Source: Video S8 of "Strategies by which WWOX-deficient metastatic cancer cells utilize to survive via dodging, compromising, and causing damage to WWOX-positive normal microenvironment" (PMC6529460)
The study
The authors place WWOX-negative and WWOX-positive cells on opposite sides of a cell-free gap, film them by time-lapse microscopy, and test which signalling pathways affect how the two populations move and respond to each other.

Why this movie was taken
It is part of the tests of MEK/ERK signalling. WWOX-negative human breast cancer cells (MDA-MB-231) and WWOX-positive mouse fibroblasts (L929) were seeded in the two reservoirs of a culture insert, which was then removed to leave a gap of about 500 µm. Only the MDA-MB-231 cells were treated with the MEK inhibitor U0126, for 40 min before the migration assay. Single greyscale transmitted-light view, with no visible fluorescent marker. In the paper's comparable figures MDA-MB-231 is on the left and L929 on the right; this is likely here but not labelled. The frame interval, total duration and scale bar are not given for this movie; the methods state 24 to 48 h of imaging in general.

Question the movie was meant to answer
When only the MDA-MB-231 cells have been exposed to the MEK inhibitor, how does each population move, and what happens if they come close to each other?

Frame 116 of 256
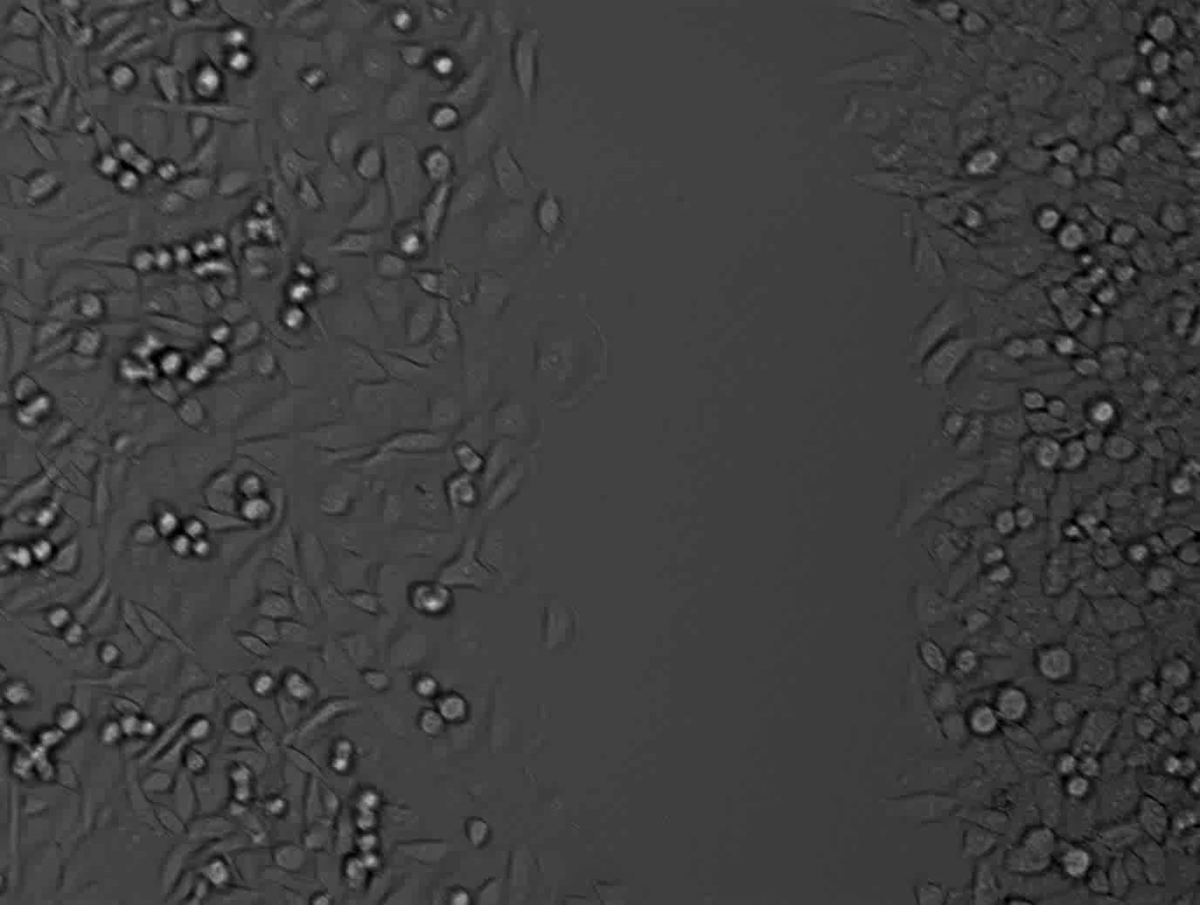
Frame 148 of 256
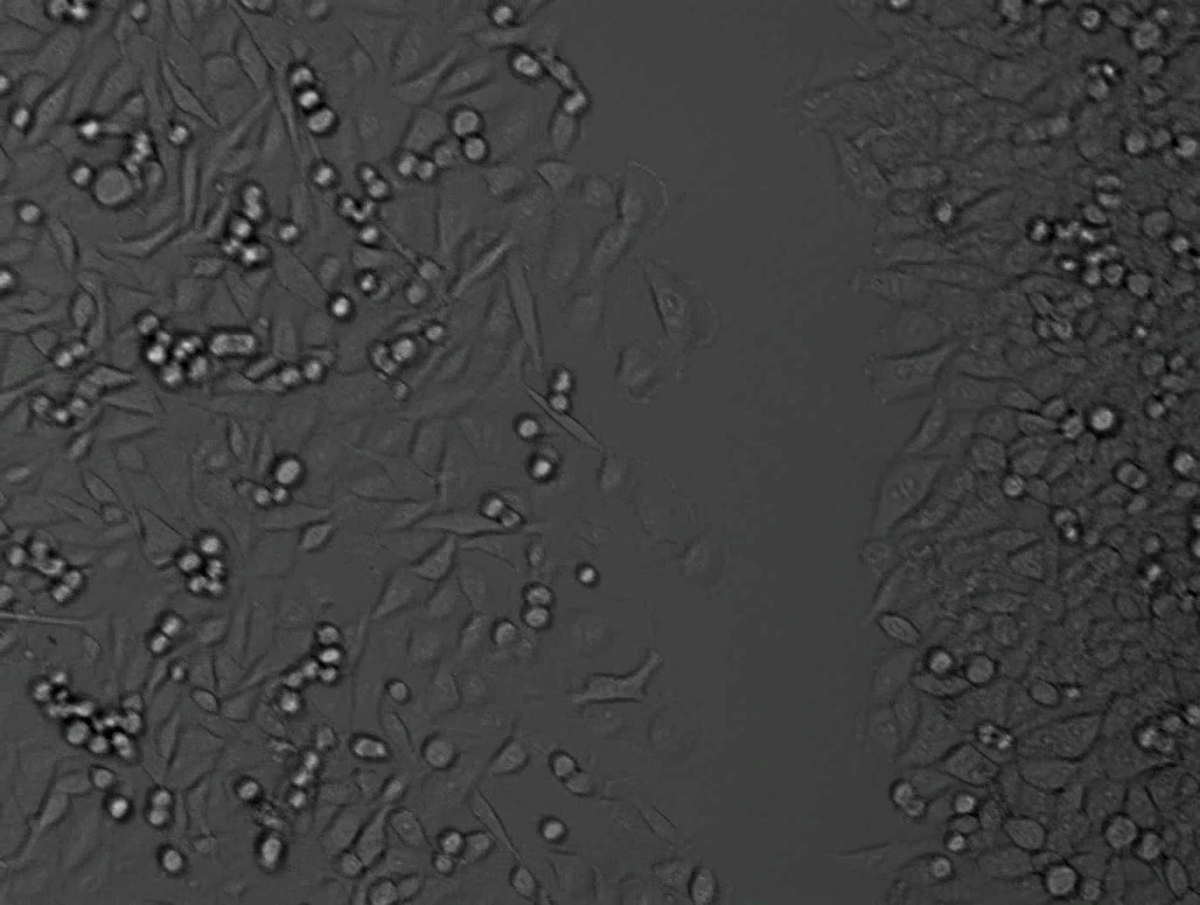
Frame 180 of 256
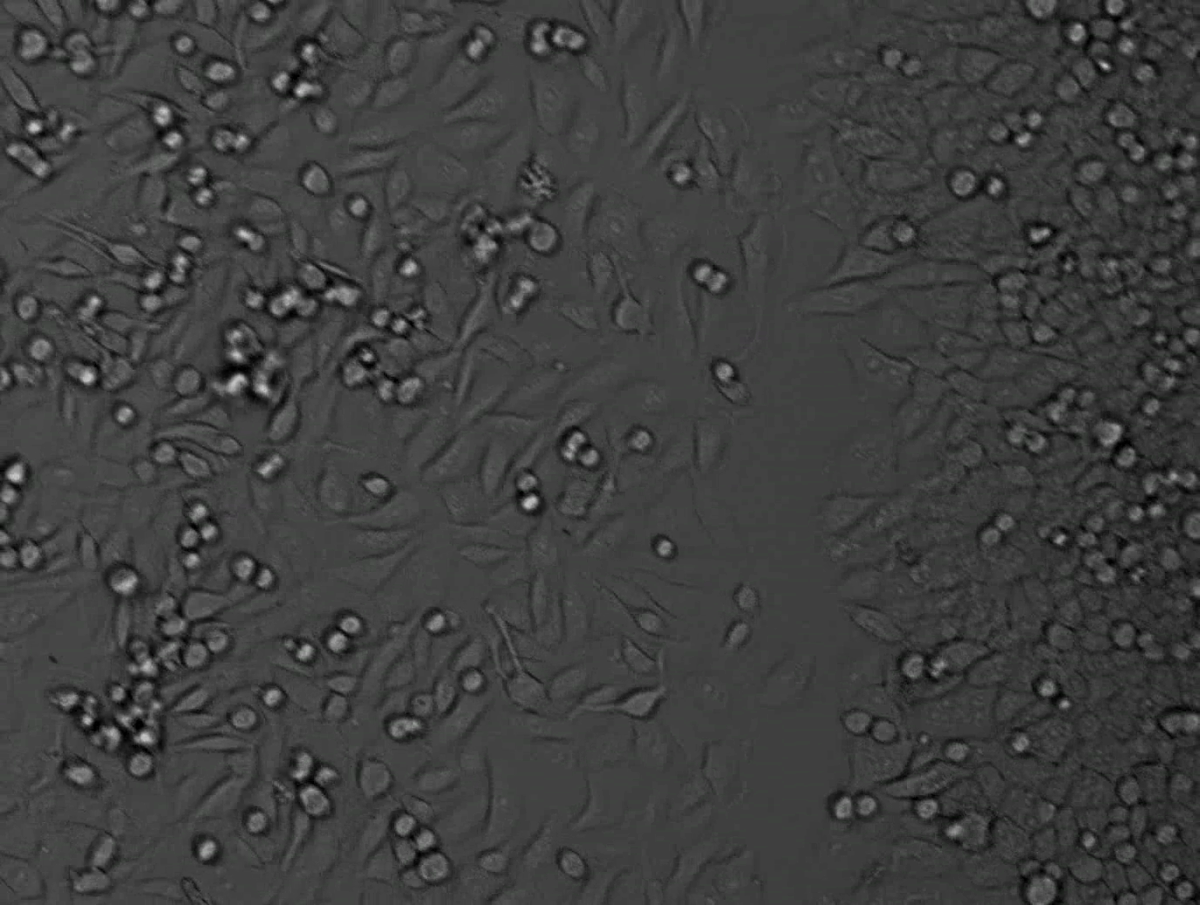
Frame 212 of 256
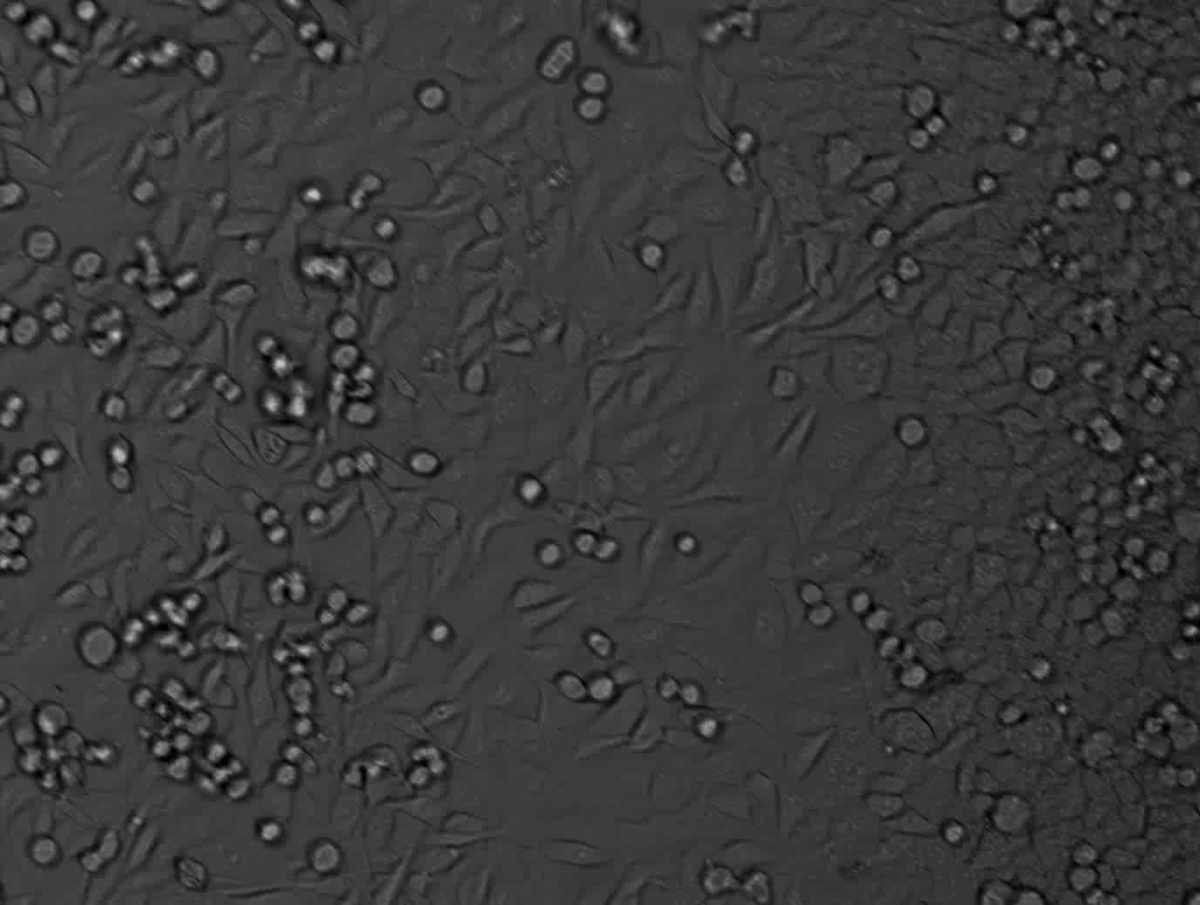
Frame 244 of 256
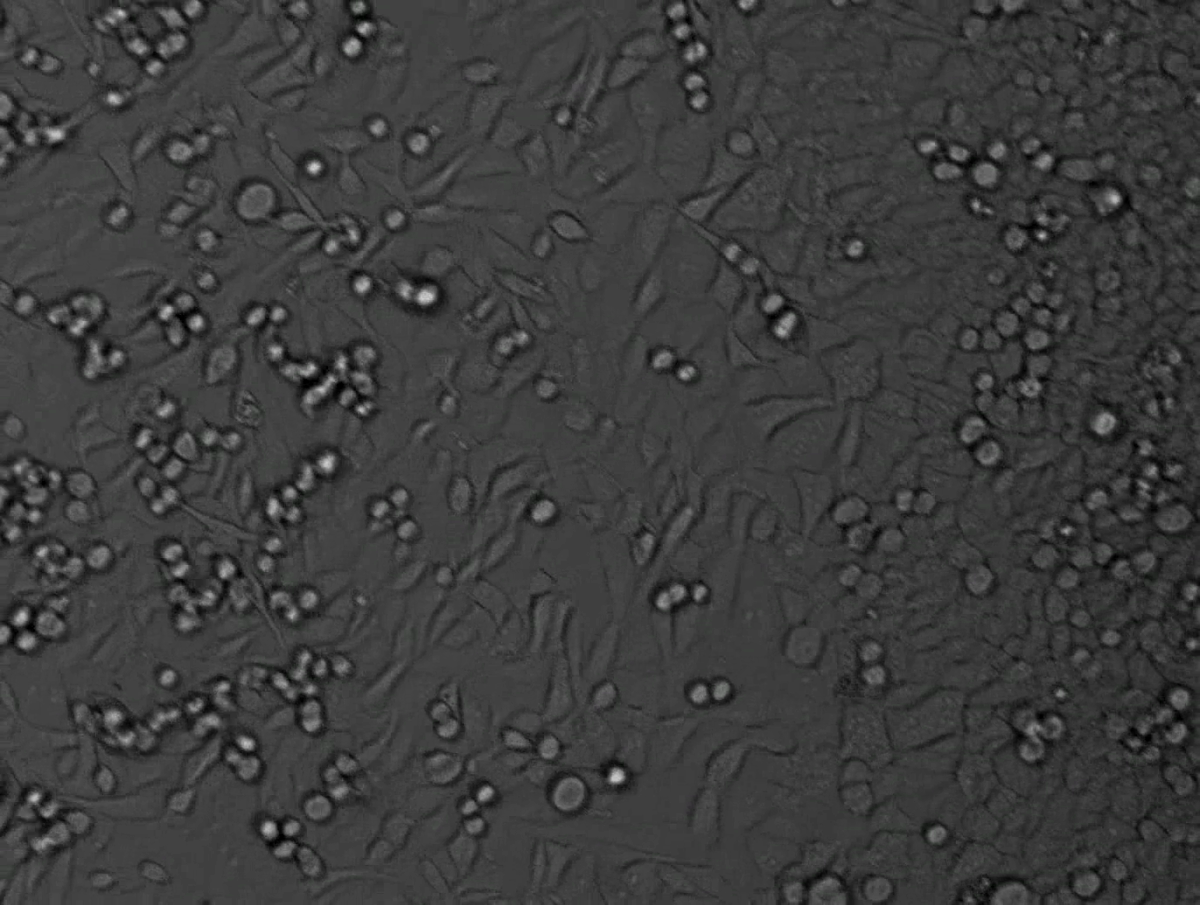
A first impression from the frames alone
The right sheet's longest pointed cell extends straight toward the round progeny of the left leader, near the first contact site. Seen: the left leader rounds into a large sphere (161) and breaks into small round cells (168). A round pair stays at that height through about 175-197. From about 168-175 a long, tapered right-margin cell points along the same line, and by 190-197 its tip lies close to the pair, near where the fronts first meet. Known: dividing or dying cells and local secretion can orient fibroblast protrusion. Inference: this could be targeted protrusion toward the progeny. It could also be chance, because the leader was the nearest left cell. The notes describe the points and the division separately and do not connect them.

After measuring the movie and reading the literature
Pointed fibroblast formed before its neighbour divided
In the one case examined, a long pointed fibroblast that seemed to reach for the round daughters of a dividing cancer cell was already pointing that way and advancing fastest before the division, and then slowed, so the division did not start its growth.

What could not be tested comes first: there is one pointed cell, one dividing leader, no replicate of this condition and no perturbation. Cause is therefore inferred; only the order of events is shown.

Two cell sheets close a gap, human breast cancer cells on the left and mouse fibroblasts on the right. The first reader saw the foremost cancer cell round up and break into small round cells, and a long pointed fibroblast opposite that seemed to extend toward them.

The participants are real. The leader is spread at frame 157, spherical at 159-164 and divided into several bodies at 165-167; a round pair stays there to about 199. The pointed fibroblast is also real, and at 161-169 it does lie level with the round cells.

The sequence is wrong. The fibroblast leaves the margin at about 141-144 and points left by 146-155, before the leader rounds. Its tip moved 3.7±0.3 px per frame before the division, then 1.9±0.6, 1.2±0.5 and 0.7±0.4; an automatic trace agrees through frame 175. Later the direction fails too: the axis tilts down, missing the pair by about 18° at 175 and 30° at 183 (from a check coordinates). From about 177 another spread cancer cell lies between, and the tip meets that cell. A fixed speck argues against drift to frame 172 and registration does so afterwards.

Is there a general tendency? How far the right front protrudes on rows facing round left cells was compared with circularly shifted positions. In this movie the difference is +0.8 px (p=0.31), and after rounding +3.1 px (p=0.19, 11 frames). In Video S7 it is -0.9 px (p=0.54), with 10 of 75 prominent points facing a round cell. Injected 20 px protrusions are recovered. Going the other way, 11 of 19 prominent points in this movie touched a facing row, against 26% of rows; that count has no null and repeats the same points, but it is a reason for caution.

The best explanation is an ordinary margin cell moving into free space, with the division opposite by coincidence (about 90%). Sensing of the intact leader remains possible: the tip sped up at about 141, with the leader some 95-100 µm away. Pointed cells at wider gaps in S7 make that unnecessary.

The paper's text passages and Fig S7 report collective migration and merging, not this event; Fig 3d shows pointed fibroblast margins. Margin leaders without a distant target are known in epithelia (PMC6110746).

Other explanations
(a) Protrusion targeted at the progeny: about 3%. For: same height at 159-169; continued slow advance; S8 point counts above. Against: growth precedes division, speed falls, axis later misses the pair, another cell intervenes, row-based tests null.
(b) The right cell sensed the intact left leader before division: about 5%. For: both were converging at the same height; the tip sped up from 1.1 to 3.6 px/frame at about 141. Against: they were then about 165 px apart (roughly 95-100 µm if the 850 px starting gap is 500 µm), and pointed margin cells arise in S7 at wider gaps. Not tested directly.
(c) Drift or display artefact: under 1%.
(d) The point caused the leader to round up: about 1%. No contact at 158; many left cells round up far from any point (by eye).

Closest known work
Nearest: PMC6110746 (opened by passage): margin leaders in epithelial sheets emerge because followers pull on them, with no target across the gap. Same: a few edge cells protrude ahead. Differs: epithelium, one cell type, forces measured. Nothing is left as new in our case beyond the example itself.
PMC6529460 (source, opened by passage): same assay; Fig 3d shows L929 margin points; event not described.
PMC6589087 (opened by passage): heterotypic confrontation assay, Eph-ERK-dependent repulsion on contact; not protrusion toward dividing cells.
PMC6342997 (opened by passage): cancer cells adhere to elongate fibroblast protrusions in 3D collagen; not aimed at dividing cells.
PMC7912252 (abstract only, not opened): polarised leaders at a carcinoma monolayer boundary.
No hit in seven searches described fibroblast protrusion aimed at mitotic progeny across a gap.

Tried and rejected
Front tracing after about frame 180 rejected: fronts merge. Speed of other margin stretches rejected: mis-tracing, so no claim that slowing is margin-wide. First combined S8/S7/S6 position test returned nothing; rerun for S8 and S7 only, with slightly different background methods for finding round cells (median versus Gaussian). Raw counts of points facing round cells not used as evidence: no null and repeated frames. S3 and S4 not measured: annotated, lower resolution, S4 loops.

